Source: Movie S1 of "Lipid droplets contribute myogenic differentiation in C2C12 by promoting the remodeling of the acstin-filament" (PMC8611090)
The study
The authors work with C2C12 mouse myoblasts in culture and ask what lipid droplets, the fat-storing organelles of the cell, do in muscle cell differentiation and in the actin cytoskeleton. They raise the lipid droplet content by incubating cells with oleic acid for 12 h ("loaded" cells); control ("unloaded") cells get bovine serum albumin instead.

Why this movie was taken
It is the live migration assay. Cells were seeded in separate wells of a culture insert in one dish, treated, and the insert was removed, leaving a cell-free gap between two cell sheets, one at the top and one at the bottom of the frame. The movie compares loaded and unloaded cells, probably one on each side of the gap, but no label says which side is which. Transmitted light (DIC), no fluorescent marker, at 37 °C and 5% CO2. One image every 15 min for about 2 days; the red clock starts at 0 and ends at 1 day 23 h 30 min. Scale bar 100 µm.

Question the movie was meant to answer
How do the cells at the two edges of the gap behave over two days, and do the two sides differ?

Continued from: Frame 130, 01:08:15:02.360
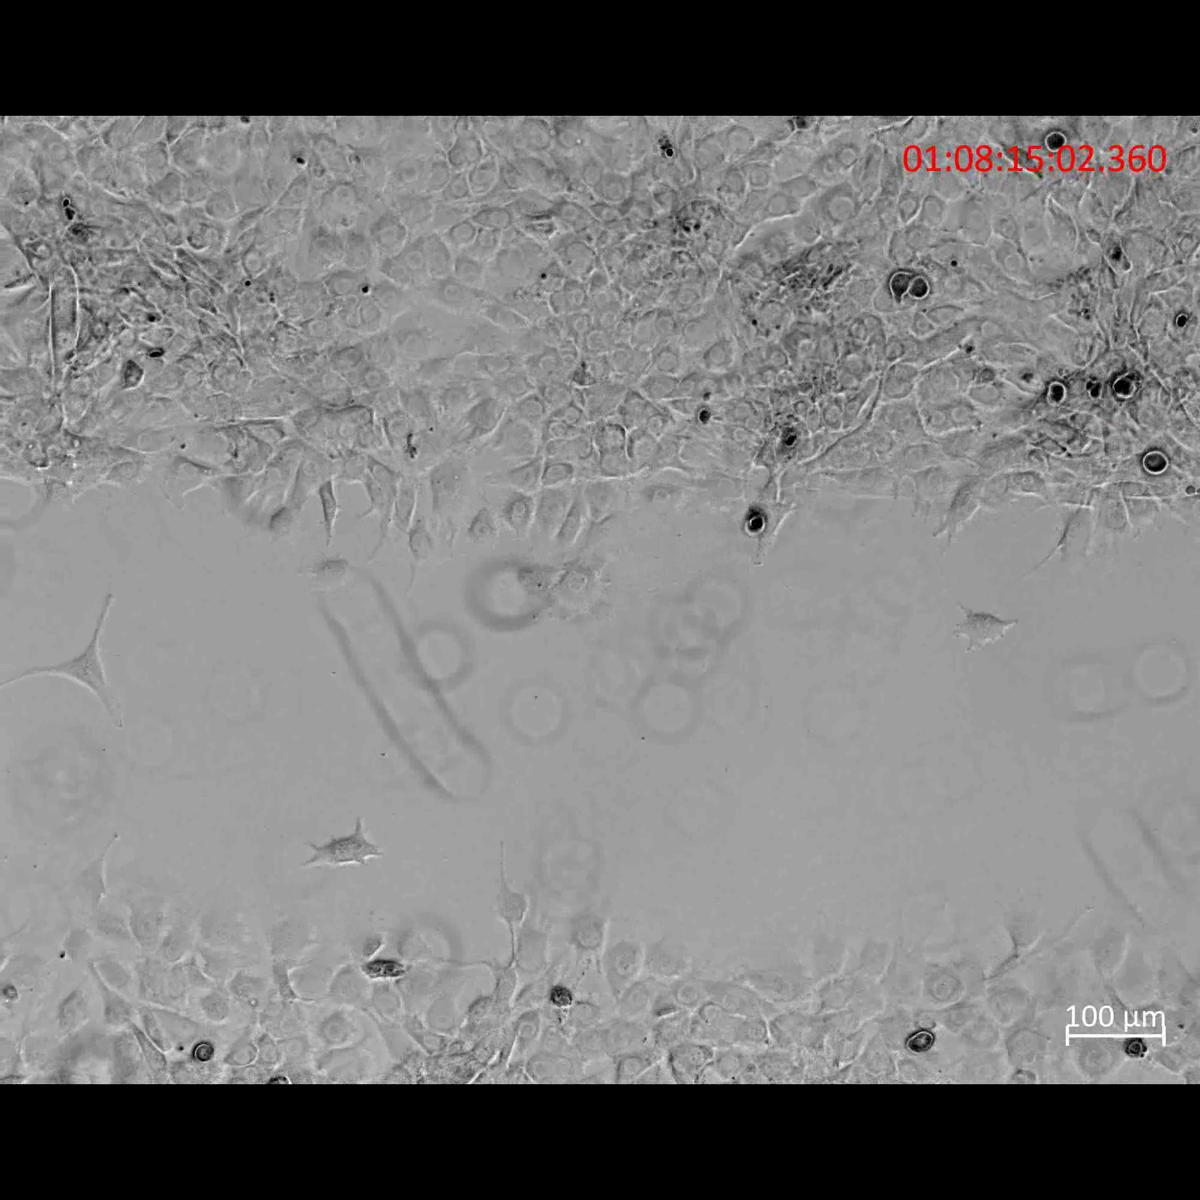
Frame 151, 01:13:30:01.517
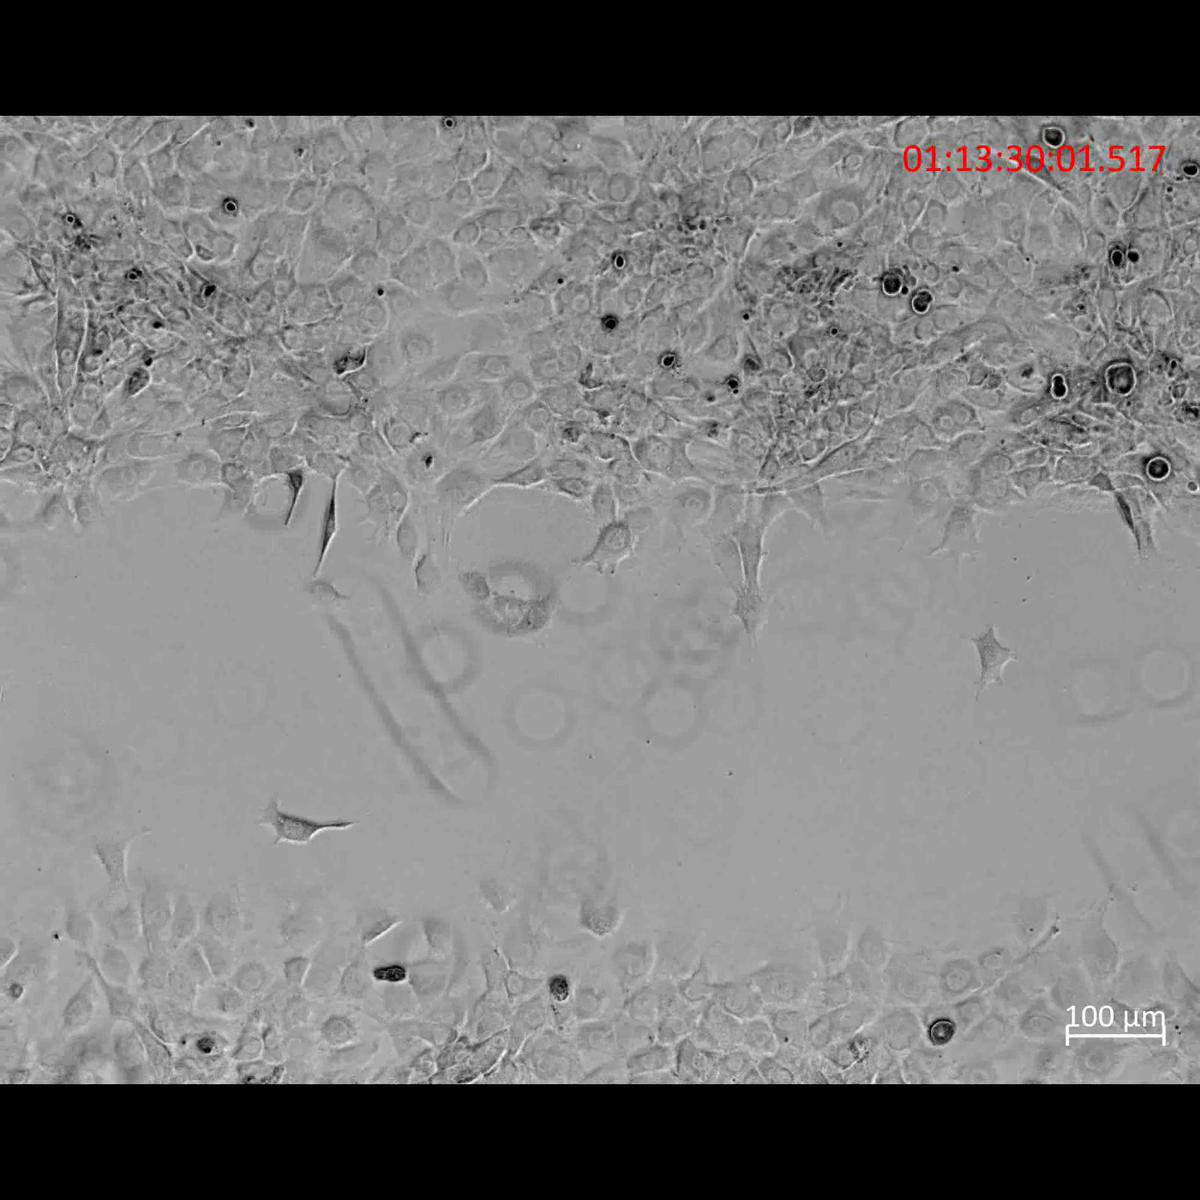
The myoblasts now enter the gap in two ways: single cells and small groups leave the upper sheet, while the lower front creeps forward as a band. The upper-edge cell that had rounded at 31:30 stays round until about 33 h and then re-spreads by 34:00, which argues against death, though an extra body beside it keeps division possible. The body at the tip then moves roughly 80 µm beyond the starting point, trailing a stretched stalk formed by two cells, so front adhesion and actomyosin pull probably now outpace rear release.

The two daughters of the arched cell also leave the margin. With a third cell they lie about 100 µm beyond the insert line by 37:30, behind them an arched, cell-free bay: movement ahead without followers filling in. A neighbour slips back toward the margin.

Allowing for drift, the lower front gains about 13 µm on average, whereas the upper margin hardly gains, so the upper side has the farthest movers but not the faster front. The detached lower cell travels about 50 to 60 µm, mostly along the gap, and the mid-gap cell drops its lower arm and leaves the field. The teardrop-shaped daughter flattens with little net gain.

Several new dark, round bodies in the upper sheet persist for one to two hours or more, suggesting death is increasing there.

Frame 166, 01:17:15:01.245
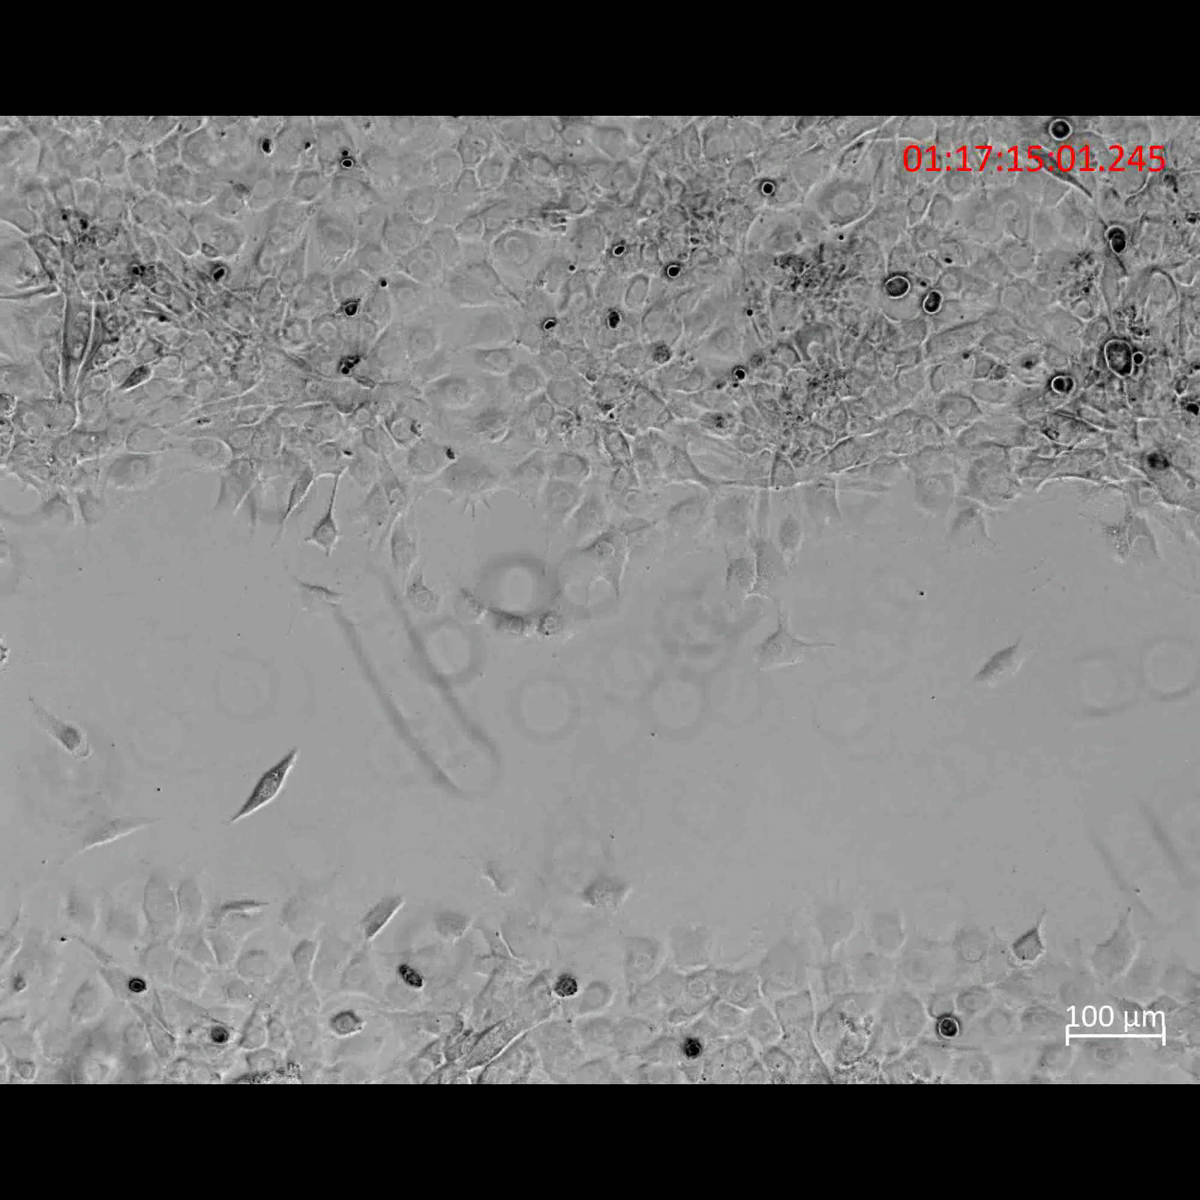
The leading myoblasts are completing their separation from the upper sheet. The cell at the tip of the stretched stalk flattens into a fan and ends roughly 50 µm from its starting point with one arm along the gap, held to the rest only by a thin rear tail. The two cells that made up the stalk stay behind and become compact, and a third body appears beside them, so this lead begins to gain followers. The arched bay, in contrast, stays cell-free: its rear margin only puts out a spiked foot of roughly 15 µm, while the three outlying cells draw in their rears and hold their place.

The detached lower cell shows how rear release gates movement: its long side process thins into a tail with a swollen end, recoils to a short knob by 40:15 and is gone by 40:30, and the cell becomes a spindle about 45 µm away on a new axis. Contraction probably overcame the tail's adhesion. The isolated upper-side cell also becomes spindle-shaped, but barely travels.

A compact pair enters mid-gap from outside the field at 38:00. One body re-spreads and migrates inward, perhaps a daughter.

New dark, round bodies join older ones in the lower sheet, at 38:30 and about 40:00, so probable death continues on both sides.

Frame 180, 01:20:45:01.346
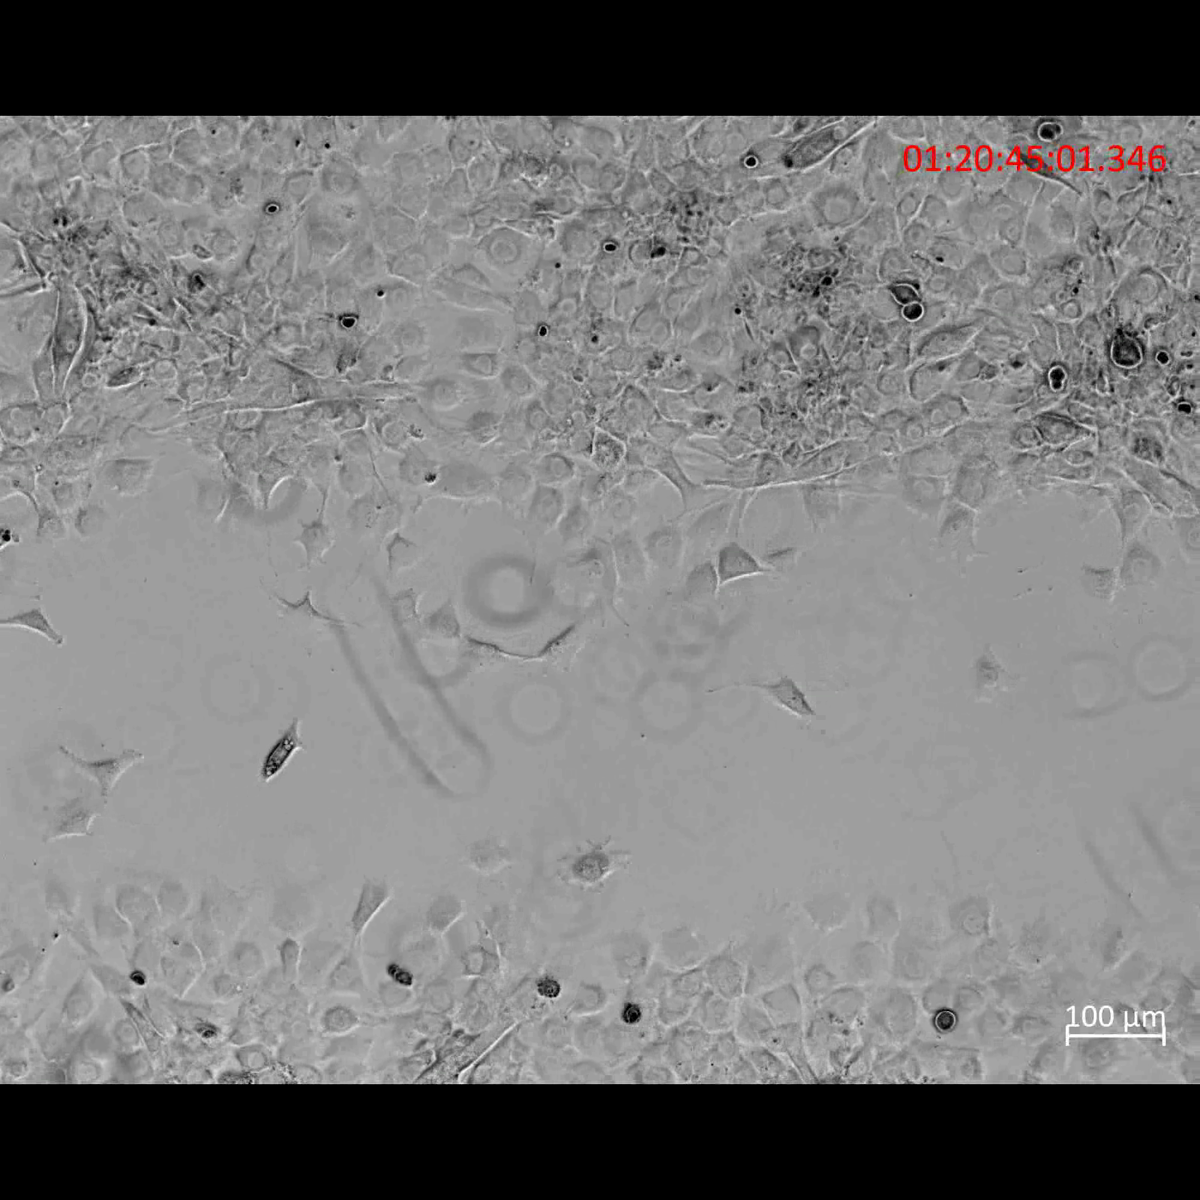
The myoblasts beyond the upper edge keep separating from one another and from the sheet, while the lower front moves up as a band. Several blunt bodies occupy the space around the former stalk. Two of the cells lying beyond the arched bay draw apart along the gap while staying joined by a thin, curved bridge, so together they form a crescent over 100 µm wide that bulges 20 to 30 µm further out; each has its own nucleus and a dense, contracted rear facing the sheet. The freed leader turns repeatedly and ends about 45 µm deeper, now trailing a long process. Farther right, an edge cell contracts by 42:00 but re-spreads with a ragged front by 43:00.

The detached lower cell hardly moves until 44:15, then drops its tail within 30 min and shortens, another rear release. One lower leader gains about 25 µm, then rounds up inside a spiky fringe: early mitotic rounding, or lost polarity.

Dark bodies persist without spreading, and one in the lower sheet slides about 50 to 60 µm, fitting loosely attached dead cells. Averaged along the edge, both fronts now lie roughly 40 µm past their insert lines; the upper one is more uneven, with loose cells ahead, and density could still explain this.

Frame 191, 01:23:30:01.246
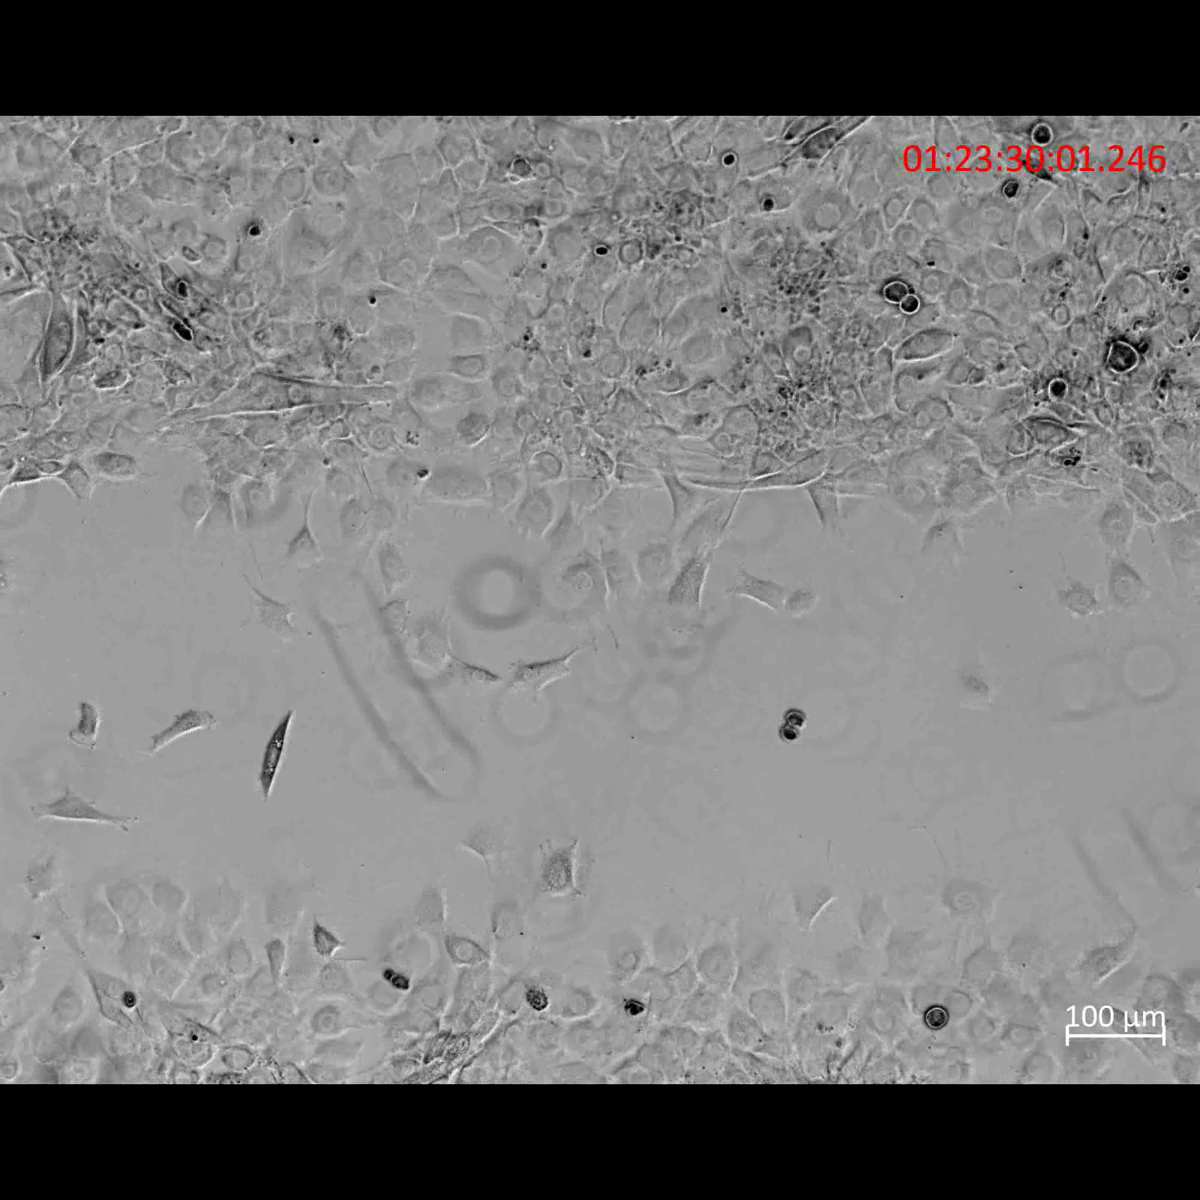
The leading myoblasts keep cycling while they migrate, so division now seeds new cells inside the gap. The freed upper leader re-orients with spiky protrusions, is round by 47:00 and two bodies by 47:30, a probable mitosis. A spread upper-edge cell is already a tight pair at 45:15; its daughters re-spread within about an hour.

The bridge between the two cells of the upper crescent thins and breaks by 46:00, leaving two separate, elongated bodies, as if each pulled away until the link gave. Two mid-gap cells of uncertain origin each travel roughly 100 µm, whereas the detached lower cell only re-elongates. The fringed lower leader re-spreads as one cell, favouring lost polarity over mitosis, and a lower-edge cell contracts back toward its sheet.

After two days the gap remains open. The upper edge has supplied more leaders, while the lower front has advanced as a more even band, and the upper sheet's higher density and the unlabelled sides prevent attributing this to lipid droplets.

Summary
C2C12 myoblasts cross a free space by polarised actin protrusion, new adhesion, contraction and rear release, while division replaces cells and supplies leaders. From about 3 to 12 h, edge cells mainly probed with thin processes, many of which later retracted. By 18 h, whole bodies had moved past the insert lines, and from about 25 h single cells broke away. Upper-edge leaders detached mainly between 34 and 42 h, and only some had followers. Mitosis occurred in both sheets, at both edges and among leaders. Persistent dark round bodies suggest some death in both sheets.

The blurred rings and rods keep their arrangement for two days, so they are probably fixed to the dish. They and the cell sheets show a field drift of roughly 80 µm toward the lower sheet. Allowing for that, the lower front advanced about 45 µm on average and up to roughly 90 µm, as a fairly even band. The upper front ranged from almost none to about 100 µm, with isolated leaders farther out. The gap stayed open.

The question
The movie answers this partly. Both edges start straight (0 h), probe and advance slightly (18 h), then release individual cells (27:15 and 37:30) without closing the gap (47:30). The sides differ in style: the upper edge moves first, stays ragged and sends out more leaders, while the lower cells move outward as a looser, more even front that catches up between about 32 and 37 h. At 44:45 both fronts average roughly 40 µm past their insert lines. At the end the upper cells reach farther, but this rests on a few outlying cells, so I can't call either side faster overall. The upper sheet was already denser at 0 h, some mid-gap cells have unknown origin, and only one field is shown. Without labels, no difference can be assigned to lipid droplets.

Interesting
1. Edge divisions often produce the next leader. After divisions at 9:15, 14:15 and 22:15 (upper edge) and 29:15 (both edges), at least one daughter moved into the gap, and after 22:15 and at the lower edge after 29:15 it followed its mother's former process. In other cultured cells, retraction fibres guide daughters as they re-spread into the mother's footprint (PMC7614879), so they or residual adhesions could store direction here. Confidence is moderate that daughters lead, low that direction is inherited (two clear cases). Test: image LifeAct and paxillin through division, and compare daughters with non-dividing edge cells on micropatterned lines.

2. Rear release may limit single-cell migration. The detached lower cell lost its tail near 27:30, 40:15 and 44:30, then shortened or moved on a new axis. Adhesion turnover may set both speed and turning. Confidence is moderate for this cell, low for the population. Test: track many cells with labelled adhesions, with and without mild ROCK or calpain inhibition.

3. Long, aligned cells appear in the upper sheet by 47:30, and a large spindle near its left end seems to persist from about 23 h. Crowding could align myoblasts, or differentiation may be starting; fusion is not visible. Confidence is low. Test: stain myogenin, myosin heavy chain and nuclei in density-matched loaded and unloaded sheets.

